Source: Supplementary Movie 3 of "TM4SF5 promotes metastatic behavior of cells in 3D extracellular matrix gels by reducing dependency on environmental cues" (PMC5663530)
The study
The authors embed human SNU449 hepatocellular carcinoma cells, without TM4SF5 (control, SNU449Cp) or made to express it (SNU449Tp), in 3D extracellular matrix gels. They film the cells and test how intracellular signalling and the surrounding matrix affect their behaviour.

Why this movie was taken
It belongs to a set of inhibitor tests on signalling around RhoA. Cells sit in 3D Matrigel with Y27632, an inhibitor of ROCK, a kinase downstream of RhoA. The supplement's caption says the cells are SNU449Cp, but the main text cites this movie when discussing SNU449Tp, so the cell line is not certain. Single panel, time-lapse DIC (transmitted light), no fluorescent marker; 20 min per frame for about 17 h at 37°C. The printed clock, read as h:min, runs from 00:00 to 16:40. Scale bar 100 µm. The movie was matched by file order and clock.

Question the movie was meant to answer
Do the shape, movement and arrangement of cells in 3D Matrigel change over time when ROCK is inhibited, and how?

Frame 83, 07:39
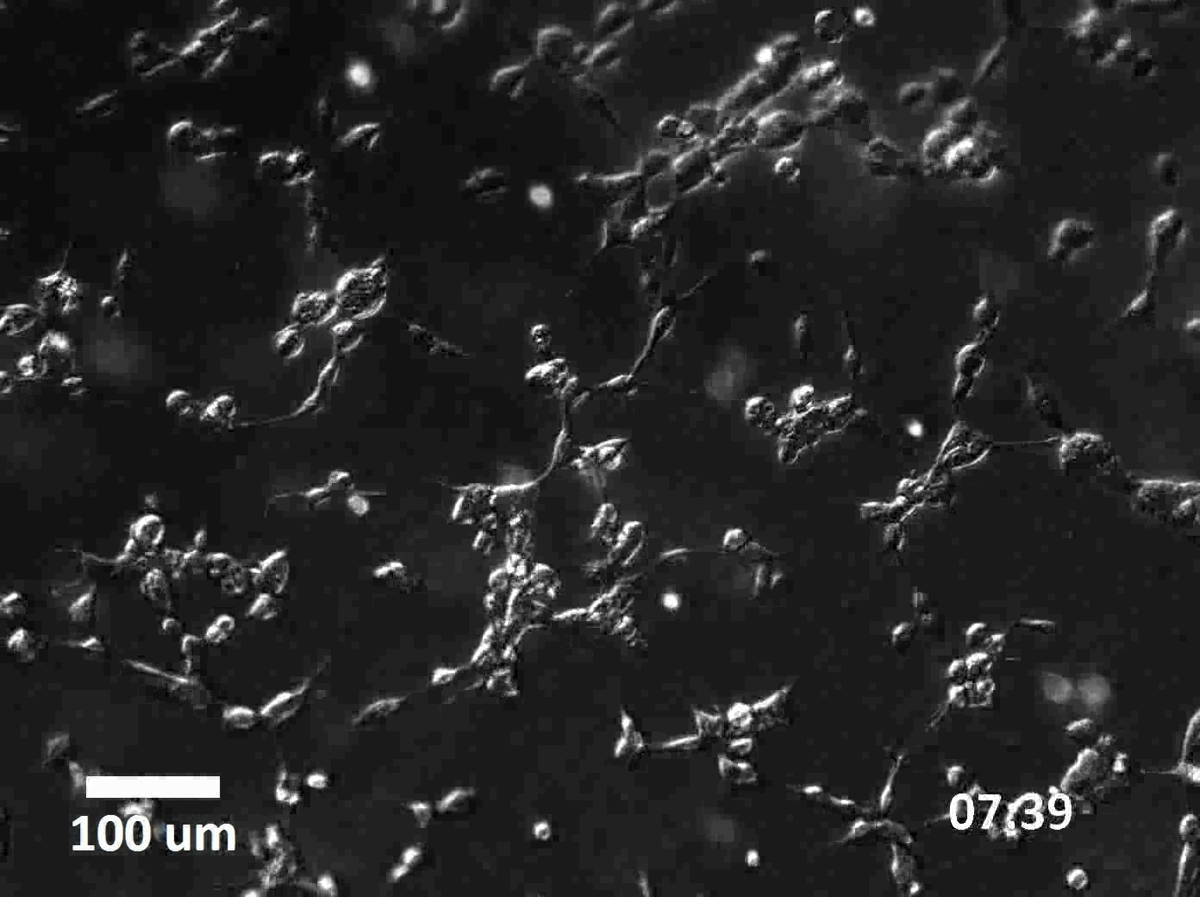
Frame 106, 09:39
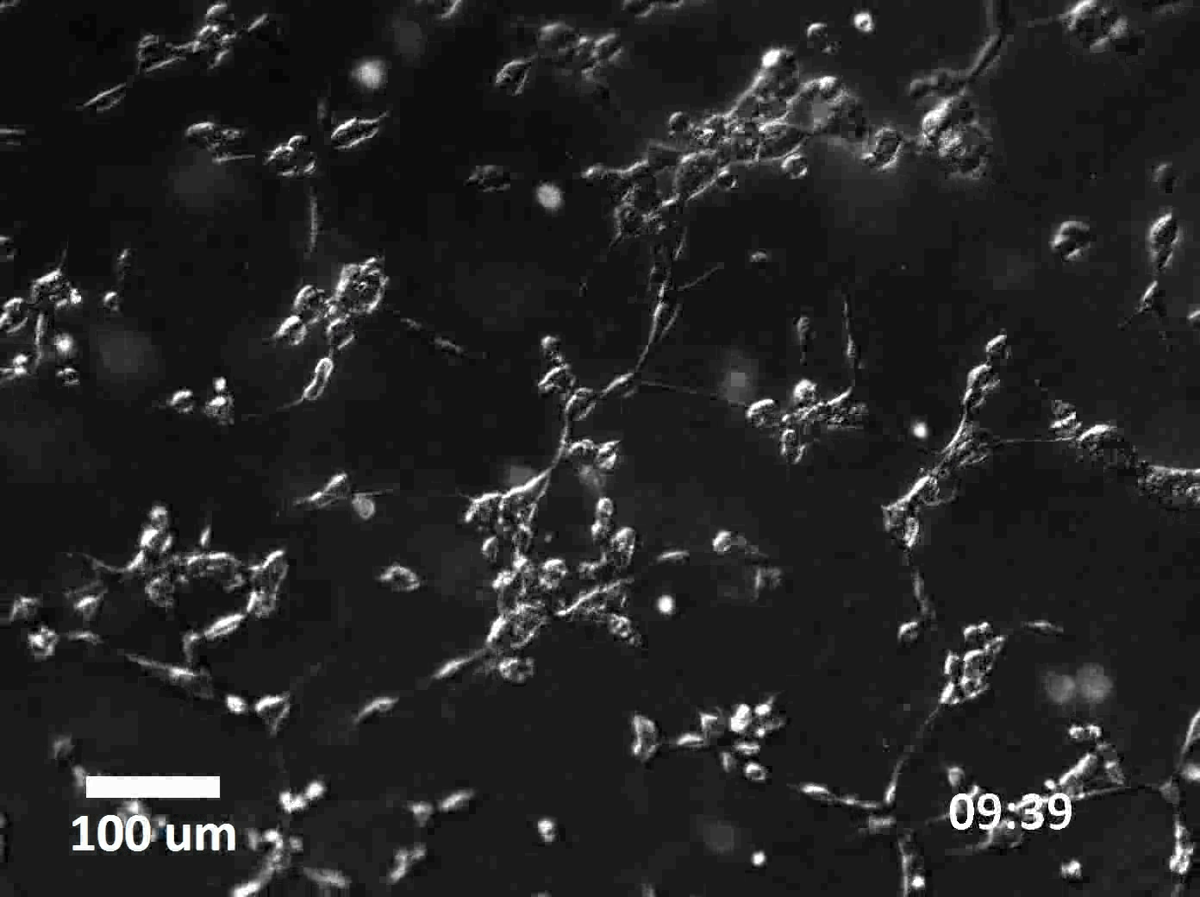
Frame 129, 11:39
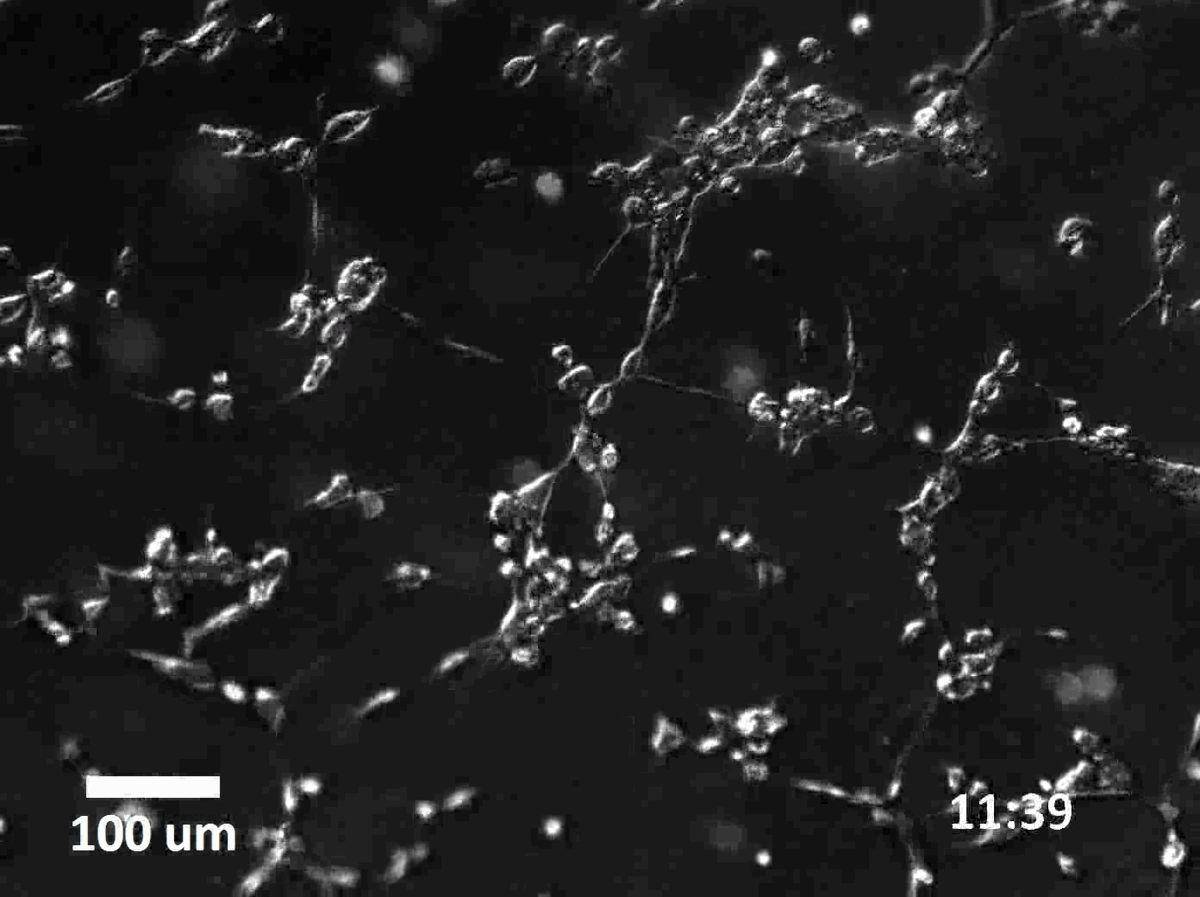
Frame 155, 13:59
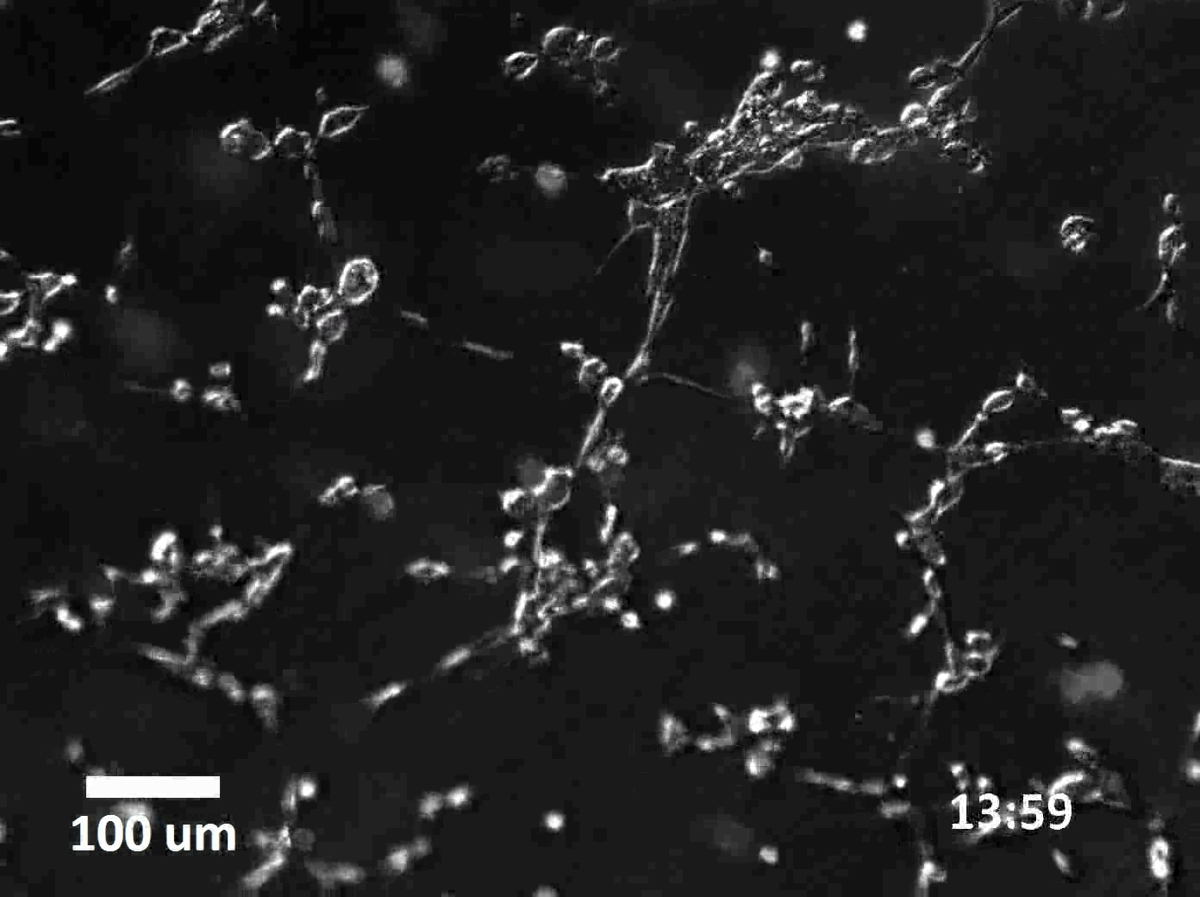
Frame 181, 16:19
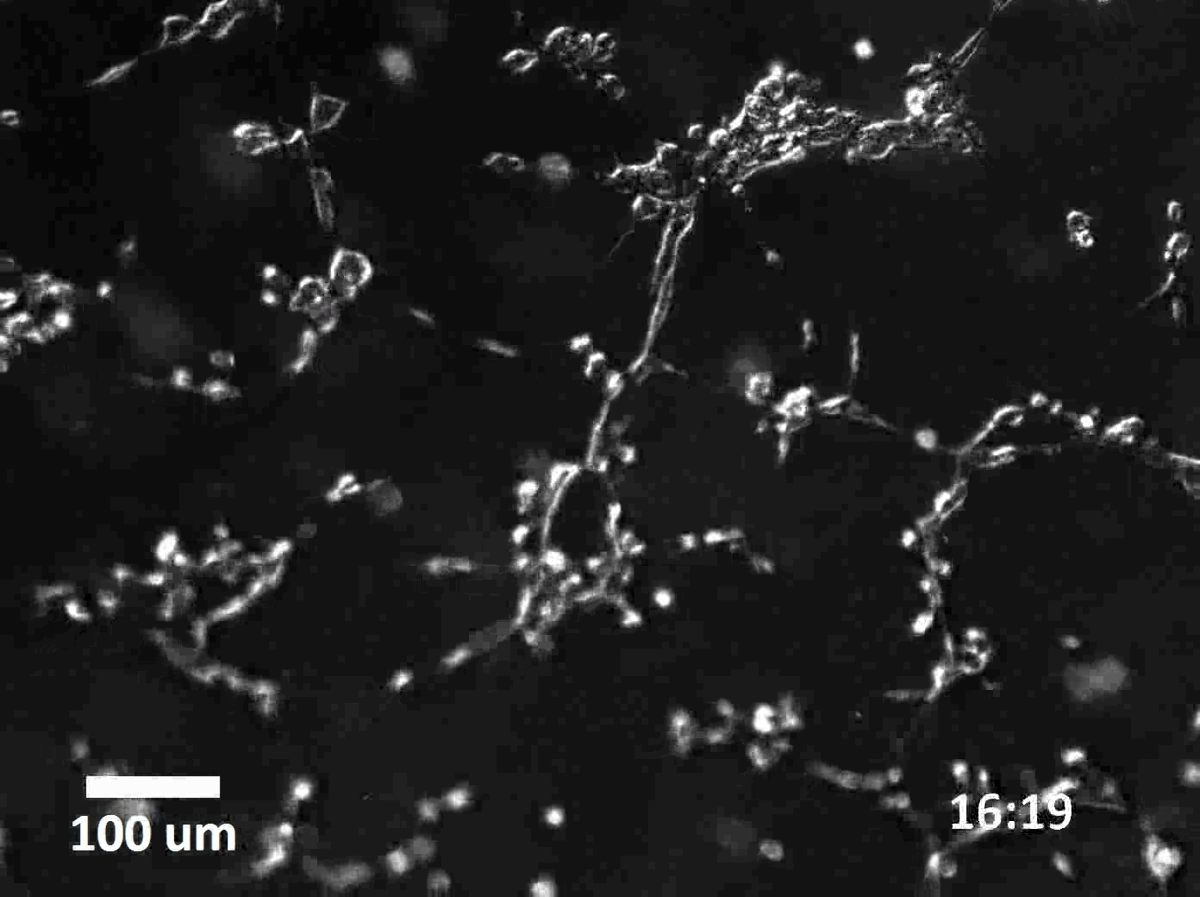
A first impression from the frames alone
One dim round cell draws out into a rod, then becomes two collinear rods with a clear gap. Seen: a faint rounded cell to the right of the upper-left cluster elongates from about 06:19 into a thin oblique streak pointing from that cluster toward the tip of the central chain. By about 11:20-12:00 the streak is two separate straight rods on the same line, together spanning roughly 80 µm, and they keep that alignment to the end without visibly joining either neighbour. The notes do not describe this. Inference: it could be one very long cell whose thin middle is invisible, a cell torn into two pieces, daughters separated along one track, or a second cell entering the same track. Collinear rods in an otherwise empty gap suggest a straight physical guide in the gel. Known from other work: reduced ROCK activity can leave cells with long tails that retract poorly.

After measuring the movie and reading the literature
Two rods are probably sisters of one division
One faint cell in the gel rounds up, becomes two bodies that stretch into thin rods, and the rods drift apart on roughly one line, which looks like an ordinary cell division rather than a cell tearing in two.

What cannot be shown comes first. This is one cell, in transmitted light, imaged every 20 minutes, and blurred for its first five hours. Nuclei, membrane and matrix are unlabelled, so a completed division, a severed bridge and a guide in the gel are all untested.

The observation itself holds. The file contains 51 distinct images. The cell is a blurred body until about 05:20, a crisp, bright-rimmed sphere at 06:00, and two lobes with a small bleb at 06:20; at 06:40 the lower-right lobe begins to extend. Only then does the streak appear. A gap is measurable by 08:00-08:40, well before the 11:20 the reader gave. Centre spacing grows from 30 to 63 µm, beyond what field drift explains. The rods are aligned loosely: late on their axes differ by about 10-19°.

One round body that becomes two before it elongates is what a dividing cell does, and it argues against one cell being stretched until it tore. A clear comparison cell in the same movie, at 04:00-04:20, follows the same steps; a second, at 10:40-11:00, is crowded and only probable. In the sharper fifth movie, with no ROCK inhibitor in its caption, three of three cells I followed go from one round cell to two. One pair elongates in tandem, one daughter of another pair later appears separated by a gap, and the third pair stays side by side. I chose these cells because they divide, so they show what is possible, not how often.

One measurement went against an easy proof. The target's sharpness jumps 2.8-fold for about an hour, and none of three non-dividing cells does this (at most 1.17). But one comparison division rises only about 1.4-fold and the other does not rise (1.08). The jump therefore marks an abrupt change, not mitosis as such. I put rounded division at about 82%, two cells overlapping from the start at about 11%.

The paper cites the movie for foci or network formation. Its Fig 2E SNU449Cp + Y27632 panel matches the last frame, and Figs 1, 3 and 4 and Supp Figs 2-3 plot no such event. Rounded division in Matrigel is already published for other cancer cells. What is left is one more example, useful mainly for correcting the torn-cell reading; neither ROCK dependence nor a matrix track is established.

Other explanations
1. Two overlapping cells from the start (about 11%). For: the blurred early feature is about 30 µm wide with two bright patches, and focus was poor. Against: one round outline at 06:00 and an abrupt, one-hour change.
2. One cell stretched and torn, or one long cell with an invisible middle (about 4%). For: the compressed dark background can hide a thin thread. Against: two lobes exist before any elongation, and the gap widens while the near rod lengthens too.
3. A second cell entering the track (about 1%). Against: none is seen arriving between 05:20 and 08:40, judged by eye.
4. Focus or codec artefact (about 2%). For: the cell does come into focus then, and codec blocks are visible. Against: three nearby-type controls show no such jump, and separation exceeds drift.
Straight physical guide: untested; a 10-19° mismatch late on counts against a strict straight track. ROCK dependence: untested for lack of a matched control; one tandem pair in a movie with no inhibitor in its caption shows that inhibition is not strictly needed, in another cell line and gel.

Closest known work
Nearest: PMC4872764 (opened by passages). HT1080 and MDA-MB-231 in Matrigel all divide in the round mode; in collagen many stay elongated and the long axis predicts the division axis. Same: rounded division in Matrigel. Differs: other cell lines; no ROCK inhibition in the passages read. Left as new: only one SNU449 example under Y27632 with sisters some 60 µm apart.
PMC7887597 (opened by passages): cancer cells push collagen to elongate along the mitotic axis; differs in gel, and in timing during mitosis.
PMC5702049 (abstract only): in intestinal organoids 30% of sisters separate after cytokinesis; differs in tissue.
PMC3368365 (abstract only): Y-27632 makes SW620 cells more invasive on collagen; no division outcome in the abstract.

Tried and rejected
The sharpness spike as a mitosis test: 1 of 2 comparison divisions rises weakly, 1 of 2 not at all, so it was dropped as proof of division. An earlier fixed-window control on two neighbours failed because they moved out of the window. A spike scan ranked the target 11 of 12, most other hits being moving cells. The scan of Movie 1, and of Movie 2 after a memory failure was fixed, gave mostly moving or blurred cells, so division rates with and without inhibitor could not be compared. Searches on interphase fragmentation and ROCK in cytokinesis gave nothing closer.

